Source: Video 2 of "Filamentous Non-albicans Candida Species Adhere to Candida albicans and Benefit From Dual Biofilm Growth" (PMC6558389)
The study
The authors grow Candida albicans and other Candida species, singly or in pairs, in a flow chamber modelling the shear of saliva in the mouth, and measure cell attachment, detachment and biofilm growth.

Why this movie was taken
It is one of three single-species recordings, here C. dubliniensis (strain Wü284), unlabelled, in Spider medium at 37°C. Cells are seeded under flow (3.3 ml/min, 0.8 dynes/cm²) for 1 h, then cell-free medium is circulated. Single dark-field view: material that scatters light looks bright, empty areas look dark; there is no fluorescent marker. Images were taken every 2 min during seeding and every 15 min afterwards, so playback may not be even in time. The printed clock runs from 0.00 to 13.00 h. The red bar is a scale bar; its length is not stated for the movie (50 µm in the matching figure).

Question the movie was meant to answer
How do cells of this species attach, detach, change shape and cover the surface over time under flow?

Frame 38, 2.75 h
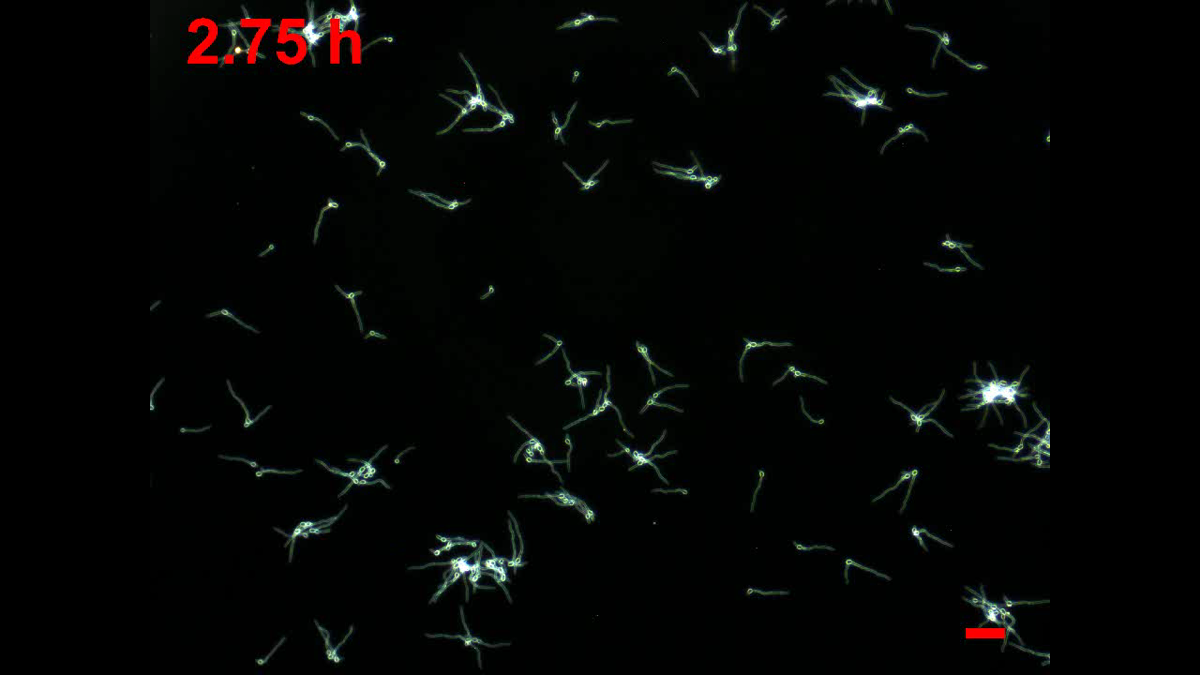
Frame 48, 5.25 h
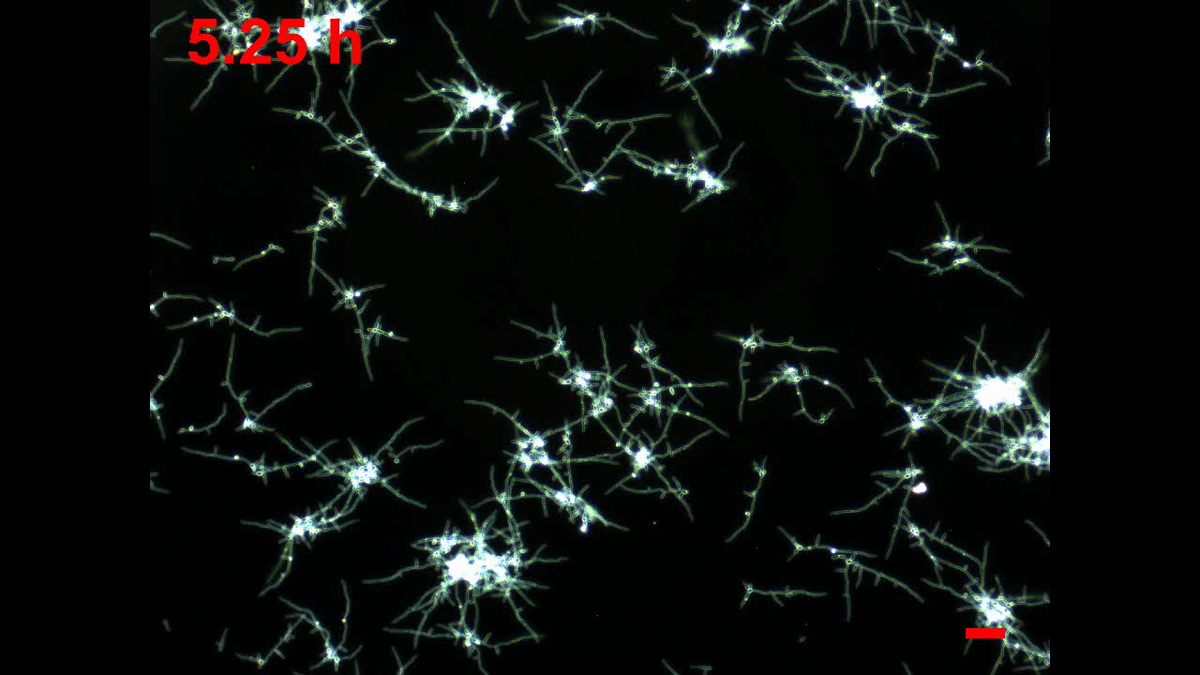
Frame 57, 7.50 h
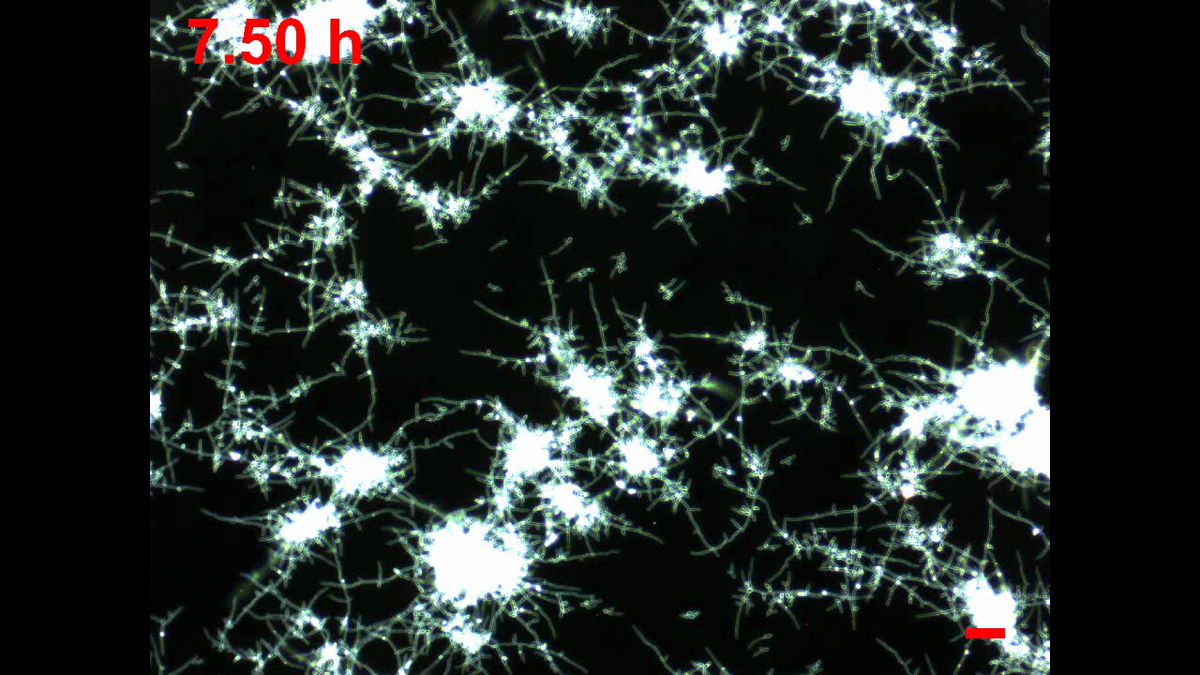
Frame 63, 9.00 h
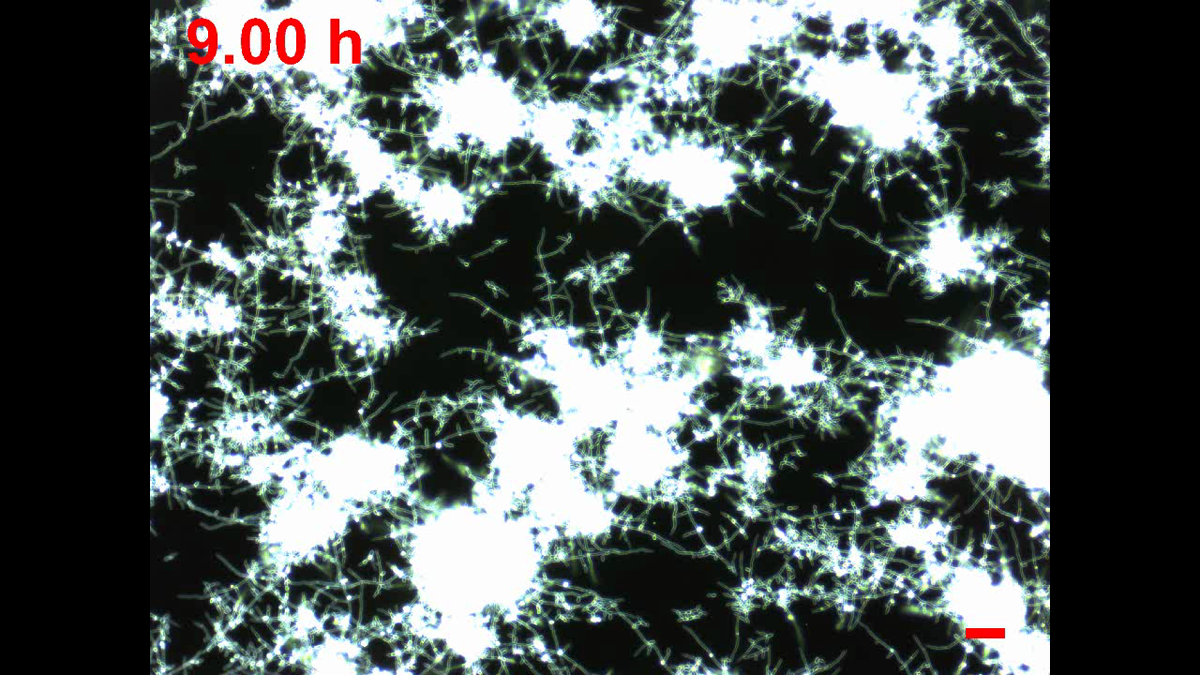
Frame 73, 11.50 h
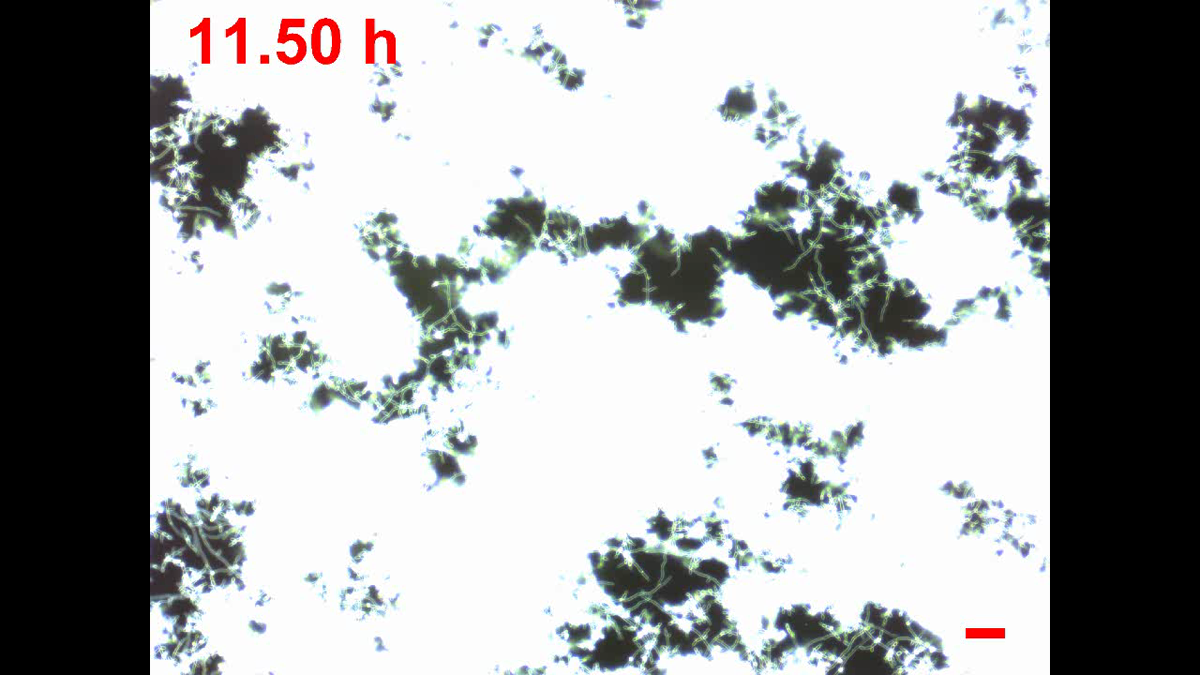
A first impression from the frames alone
Many second-generation settlers stay compact instead of repeating the founders' rapid germ-tube programme. Seen: a small branched unit present at 6.25 h (frame 52) is still only a few short cells at 7.75 h. Another, present at 7.25 h, is still a compact group of well under half a bar at 9.50 h. Founders in the same region carried tubes of about one bar by 2.75 h, gaining roughly 0.4 bar per hour. One unit from the earlier 5.75 h pulse did send out a filament and became a colony, so the response is mixed and may fall with arrival time. Inference: the recirculated medium may have changed (nutrients, pH, secreted farnesol-like inhibitors), or biofilm-derived daughters may start in a yeast-committed state. The notes describe reseeding but not this change in growth programme. The first unit also seems to be the one missing after 7.75 h, so weak filamentation may go with weak hold; that rests on one case.

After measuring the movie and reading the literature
Most late-settling yeasts still grow tubes
In one film of Candida dubliniensis, 6 of 10 closely followed cells that landed late on bare glass clearly grew tubes and 3 of 10 stayed compact, so a general switch to compact growth is not shown, although slower growth in some late cells is not ruled out.

Two limits first. The fairest test, growth from equal starting size, failed to run, and there is only one C. dubliniensis movie. Cause cannot be tested from it.

The first reader saw two small units that stayed compact late in the biofilm and proposed that many second-generation settlers abandon the founders' germ-tube programme. Compact units are real. Of ten isolated late settlers that I followed in the close-up region, 3 of 10 stayed compact, 6 of 10 carried and lengthened a clear tube of roughly 0.6-1 bar by 1.5 h, and one had a tube before arrivals buried it (eye readings). Units landing at 7.00-7.25 h lengthened tubes as those landing at 5.75-6.25 h did.

At equal age, field-wide tracking finds no significant length deficit: longest path 24 px in founders and 21 in late units at 1 h, 30 and 32 at 1.5 h; reach 12.6 and 15.8 at 1 h, 17.8 and 14.9 at 1.5 h. But only 3 to 8 late tracks reach 1.5-2 h, so this does not prove equality. Two of ten units, A and B, were enlarged in single frames by cells landing on them, which also inflates late path lengths.

Several results point the other way. Late units land longer yet gain more slowly in three of four rate comparisons (p=0.013, 4e-5 and 0.006; the fourth p=0.40). Slow units are 5 of 17 late against 4 of 39 founders, and the few late units lasting 1.75 h are stubbier (p=0.04). Four nearby founders also read longer at a nominal 1.5 h. Long units merge and drop out first, which biases these figures by an unknown amount.

A general growth block is unlikely: one colony hypha extended at about 0.5 bar/h from 5.75 to 9.5 h. The weak-hold idea rests on B, which vanished as a clump appeared 70 px away and may have moved; a founder with three long arms was also lost.

One C. albicans late unit stayed a cluster of short cells for over 4 h, in line with the paper's remark that blastospores are common there and minimal in C. dubliniensis. Text and Figures 3 and 6 do not compare settlers with founders. Reseeding from upstream is known in this system (PMC5715965).

The claimed programme change is not supported; a real slow minority has about a 20% chance.

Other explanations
1. Spent medium or a secreted inhibitor. For: medium is recirculated through filters down to 0.22 µm, which hold back cells, not solutes; slower late rates. Against: one colony hypha tip moves from about y=293 to 222 during 5.75-9.5 h, about 0.5 bar/h (one tip, eye reading), and late units E and K lengthen tubes. A block of new germination only is not excluded. Untested. About 8%.
2. A larger slow or compact minority among shed cells. For: 5 of 17 slow against 4 of 39; H and C; shape ratio; the Video 1 unit. Against: 6 of 10 tube-bearing; founders vary too; one movie; censoring by merging. About 20%.
3. Weak filamentation causes weak hold. For: 1 unit, B, is lost. Against: B had just been enlarged by arrivals, and a new clump appears 70 px away in the frame B vanishes, so it may have moved (not proven). One founder at (490,290) grew to 65 px with three arms and was then lost whole. One case each way. About 4%.
4. Pure artefact of threshold or glow. Glow merges objects after frame 56 at low threshold, but H and C are plain by eye. About 3%.

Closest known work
Nearest: PMC5715965 (passages opened). Same flow approach in C. albicans; new colonies keep forming from cells detached upstream, with continuous detachment and seeding. Differs: species; no growth comparison of founders and late settlers in the passages read.
PMC2847914 (passages opened): C. albicans cells dispersed under flow are mostly yeast, often elongated, and germinate more than planktonic yeast, opposite to a yeast-committed state. Differs: 24 h biofilms, harvested cells, no tracking.
PMC6106089 (passages opened): dispersed C. albicans cells are developmentally distinct and arise as lateral yeast. Differs: species and assay.
PMC6707306 (passages opened): attached C. albicans cells either commit to adherence or disperse; hyphae aid adhesion maintenance.
Left as new: only an unproven slower late growth in C. dubliniensis; searches 28, 30 and 38 returned no direct report.

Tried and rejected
Not run: a size-matched growth comparison, the fairest test, and a computed version of the tube readings (a check failed on loading tracks); quoted tube lengths are eye readings from gridded crops. Not testable here: spent versus fresh medium, shed versus fresh cells, a replicate. Fixed-threshold tracking gave 19 late tracks, with unequal survival rules: founders had to last to 2.25 h clock, late units only five frames. Local-background tracking gave 24, most ending by merging within 1.5 h. Decline with arrival time was not tested formally; J, K and M (frames 55-56) lengthened tubes as D, E and G (frames 50-52) did. Flow direction was not established, so movement of B is unproven.

